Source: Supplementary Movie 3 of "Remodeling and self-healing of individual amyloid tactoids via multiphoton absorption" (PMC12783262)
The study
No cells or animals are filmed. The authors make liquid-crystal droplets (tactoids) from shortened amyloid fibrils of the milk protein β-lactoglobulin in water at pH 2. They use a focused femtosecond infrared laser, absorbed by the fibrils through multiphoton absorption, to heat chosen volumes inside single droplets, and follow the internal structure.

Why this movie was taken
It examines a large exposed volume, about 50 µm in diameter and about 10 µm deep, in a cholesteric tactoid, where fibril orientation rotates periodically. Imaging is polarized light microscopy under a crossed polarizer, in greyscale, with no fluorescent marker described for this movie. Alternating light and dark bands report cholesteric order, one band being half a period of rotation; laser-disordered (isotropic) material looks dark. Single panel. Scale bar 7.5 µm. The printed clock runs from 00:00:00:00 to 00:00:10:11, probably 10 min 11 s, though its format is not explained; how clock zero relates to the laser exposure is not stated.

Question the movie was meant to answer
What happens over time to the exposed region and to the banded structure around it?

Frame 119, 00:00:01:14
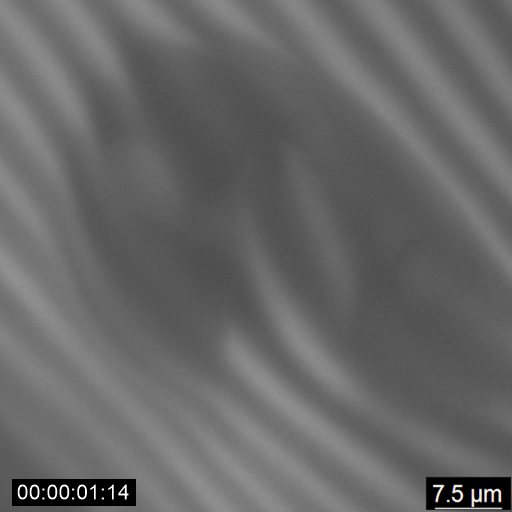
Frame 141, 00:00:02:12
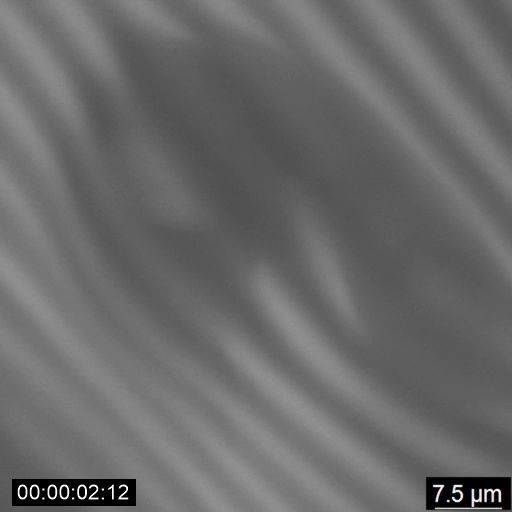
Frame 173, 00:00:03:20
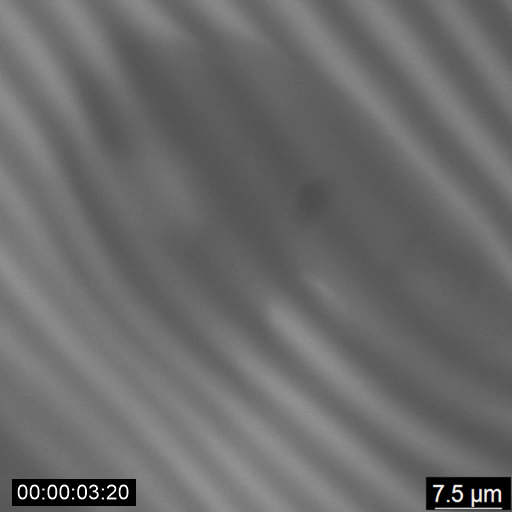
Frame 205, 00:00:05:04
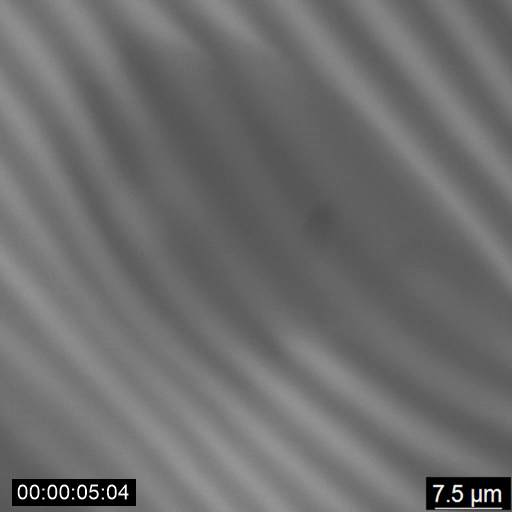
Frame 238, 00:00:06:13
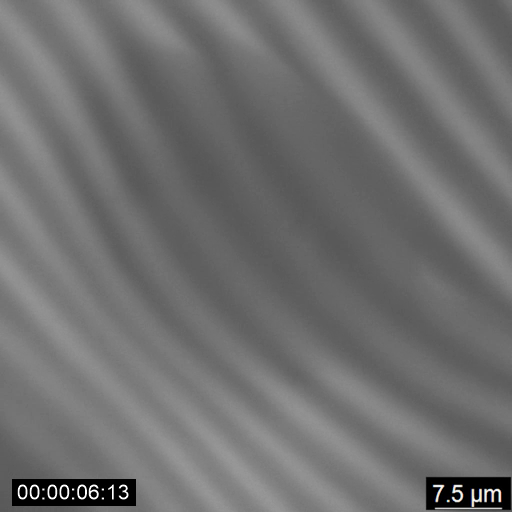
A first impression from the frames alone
A blunt band end hands over from one layer to the next, then travels out along that layer. Seen: the near-side band has a sharp blunt tip at frames 116–124. By frame 131 this tip blends into faint curved bands and the adjacent middle band carries the blunt end instead. That end then withdraws progressively toward the lower edge through frame 231 and is blurred by 238–245. Established: in layered phases a dislocation moving across layers must cut and reconnect them, whereas motion along a layer does not. Inference: one defect may have made a single discrete cross-layer hop and then moved along the layers, expelling mismatch at the core edge. The notes describe the steps separately. The competing reading is that the tip is only a contrast boundary between strongly and weakly ordered parts of the same layer, because weak bands later continue above it.

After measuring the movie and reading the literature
Travelling band end is mostly a brightness edge
In one recording of a laser-melted patch healing inside a striped protein droplet, the bright stripe ends that seem to pass a defect from one layer to the next look mainly like brightness edges on stripes that continue, and no layer mismatch was detected at them.

Two limits come first. The movie has one focal plane, so overlap of layers at different depths cannot be tested. And my defect detector failed on the visible band end in Movie 7, so its nulls rest on computer-injected dislocations.

A laser-melted patch in a cholesteric amyloid droplet reorders, and a small nucleus of bright bands merges with the surrounding layers. The first reader saw a blunt band end pass from the near-side to the middle band and run out along it, and proposed one dislocation hopping across a layer and then gliding away.

The appearance is partly right. The near-side band has a sharp end at frames 117-124; from about 126 a weak band grows above it, from about 3 to 17 grey levels by frame 171. The middle band's end withdraws along its own band by about 120 px (14 µm) between frames 132 and 243. But nothing is handed over: both ends coexist from 117 to 231.

The interpretation does not pass its own test. At 5 of 5 tip positions, one on the near-side band and four on the middle band, four filters find no phase winding (0 of 20), while an injected dislocation is found in 20 of 20. In 14 of 14 frames sampled from 145 on, the core has no singularity, although the bright end moves on for a hundred frames. The end is best read, in this one event, as an edge between strong and weak modulation on a continuing band (about 75%). Why contrast differs is untested.

Several measurements pull the other way. Before about frame 128 contrast above the near-side end is almost nil. The middle band kinks at its end until about 162. At frame 112 a singularity lay 50-60 px from the near-side end, and early band counts are unstable.

Higher in the core an opposite-sign pair approaches from frame 121 and is gone by 139, as the middle band changes its upper connection. It may be real annihilation. But mixing frames 120 and 144 reproduces 93-98% of the intermediate variance and also removes the pair, without reproducing its steady travel, and the same method gives singularities in the featureless dark hole of Movie 2 (3 of 7 frames).

The paper reports the merging, and its 557 s still in Fig. 3i shows the blunt end, unanalysed. Movies 7 and 8 show, by eye, mismatch zipping to the edge, which the paper describes. Band dislocation on tactoid fusion is known (PMC4857480). The printed clock looks like a playback timecode. The finding as stated should be dropped.

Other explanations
1. The reader's model: one dislocation hops from the near-side to the middle band, then moves along layers and is expelled at the rim. About 7%. For: a + singularity lay near the near-side tip before f113 and, in one filter, moved along the layers and then across them. Against: that order is the reverse of the proposal, it leaves the tip before f116, no singularity at the tips (0 of 20), coexisting tips, and no core singularity after f145.

2. A different real event: a dislocation pair in the upper core annihilates by f139. About 40%; compatible with the best explanation. For: 4 of 4 filters agree at f121-133, motion is progressive, and the traced middle band changes its upper connection at f126-132. Against: the core is low in contrast, and the same method gives singularities inside the featureless dark hole of Movie 2 (0 in 4 early frames, then 2, 2 and 8 in three later ones), so singularities in dark areas can be spurious. Filters are centred at 34-45 px although local spacing is 70-74 px.

3. Projection: nucleus and surroundings at different depths, one fading as the other strengthens. About 45% as the source of the pair. For: a weighted sum of frames 120 and 144 explains 93-98% of the variance in 7 of 7 intermediate frames, and the blend loses the pair without any moving defect. Against: 6 of 7 fits fall below the benchmark for near-neighbour frames (0.973), and in the blend the + moves only about 7 px before extra singularities appear, against about 45 px in the movie. For the tip itself, a cross-fade of frames 150 and 240 fits worse (0.83-0.93 in 7 frames), so the tip is a moving edge, not a simple fade.

4. Drift, defocus or compression: <5%. Rim bands shift by at most about 7 px from f116 to f238.

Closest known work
Nearest opened: PMC12783262 (source): same movie, merging of nucleus and surroundings reported. Left as new: only the description that bright band ends slide along continuing bands, and a possible early pair whose reality is untested.
PMC4857480 (opened): fusing cellulose nanocrystal tactoids; bands 'bend, fold, elongate or dislocate' and heal slowly. Same: mismatched cholesteric bands joining. Differs: separate droplets fuse, defects often persist, no laser melting.
PMC7493995 (opened): β-lactoglobulin amyloid cholesterics relaxing in capillaries, defects released over days. Same material; different geometry and time scale.
PMC13325512, PMC7591495, PMC6718687: abstracts only; no matching tracking there.

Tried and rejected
Hop between bands: rejected, both tips coexist f117-231. Phase circuit at the tips: 0 of 20, injected control 20 of 20. Natural positive control on Movies 7 and 8: failed; overlay text and droplet edges dominate and the visible band end in Movie 7 was not recovered. Negative control on Movie 2: 4 of 7 frames clean, 3 of 7 with singularities in the dark hole. Band counts before f162: too noisy. Tip position from f112-114 is unreliable for the middle band (tracer finds the filament's far end). Focal-depth test: cannot be run.

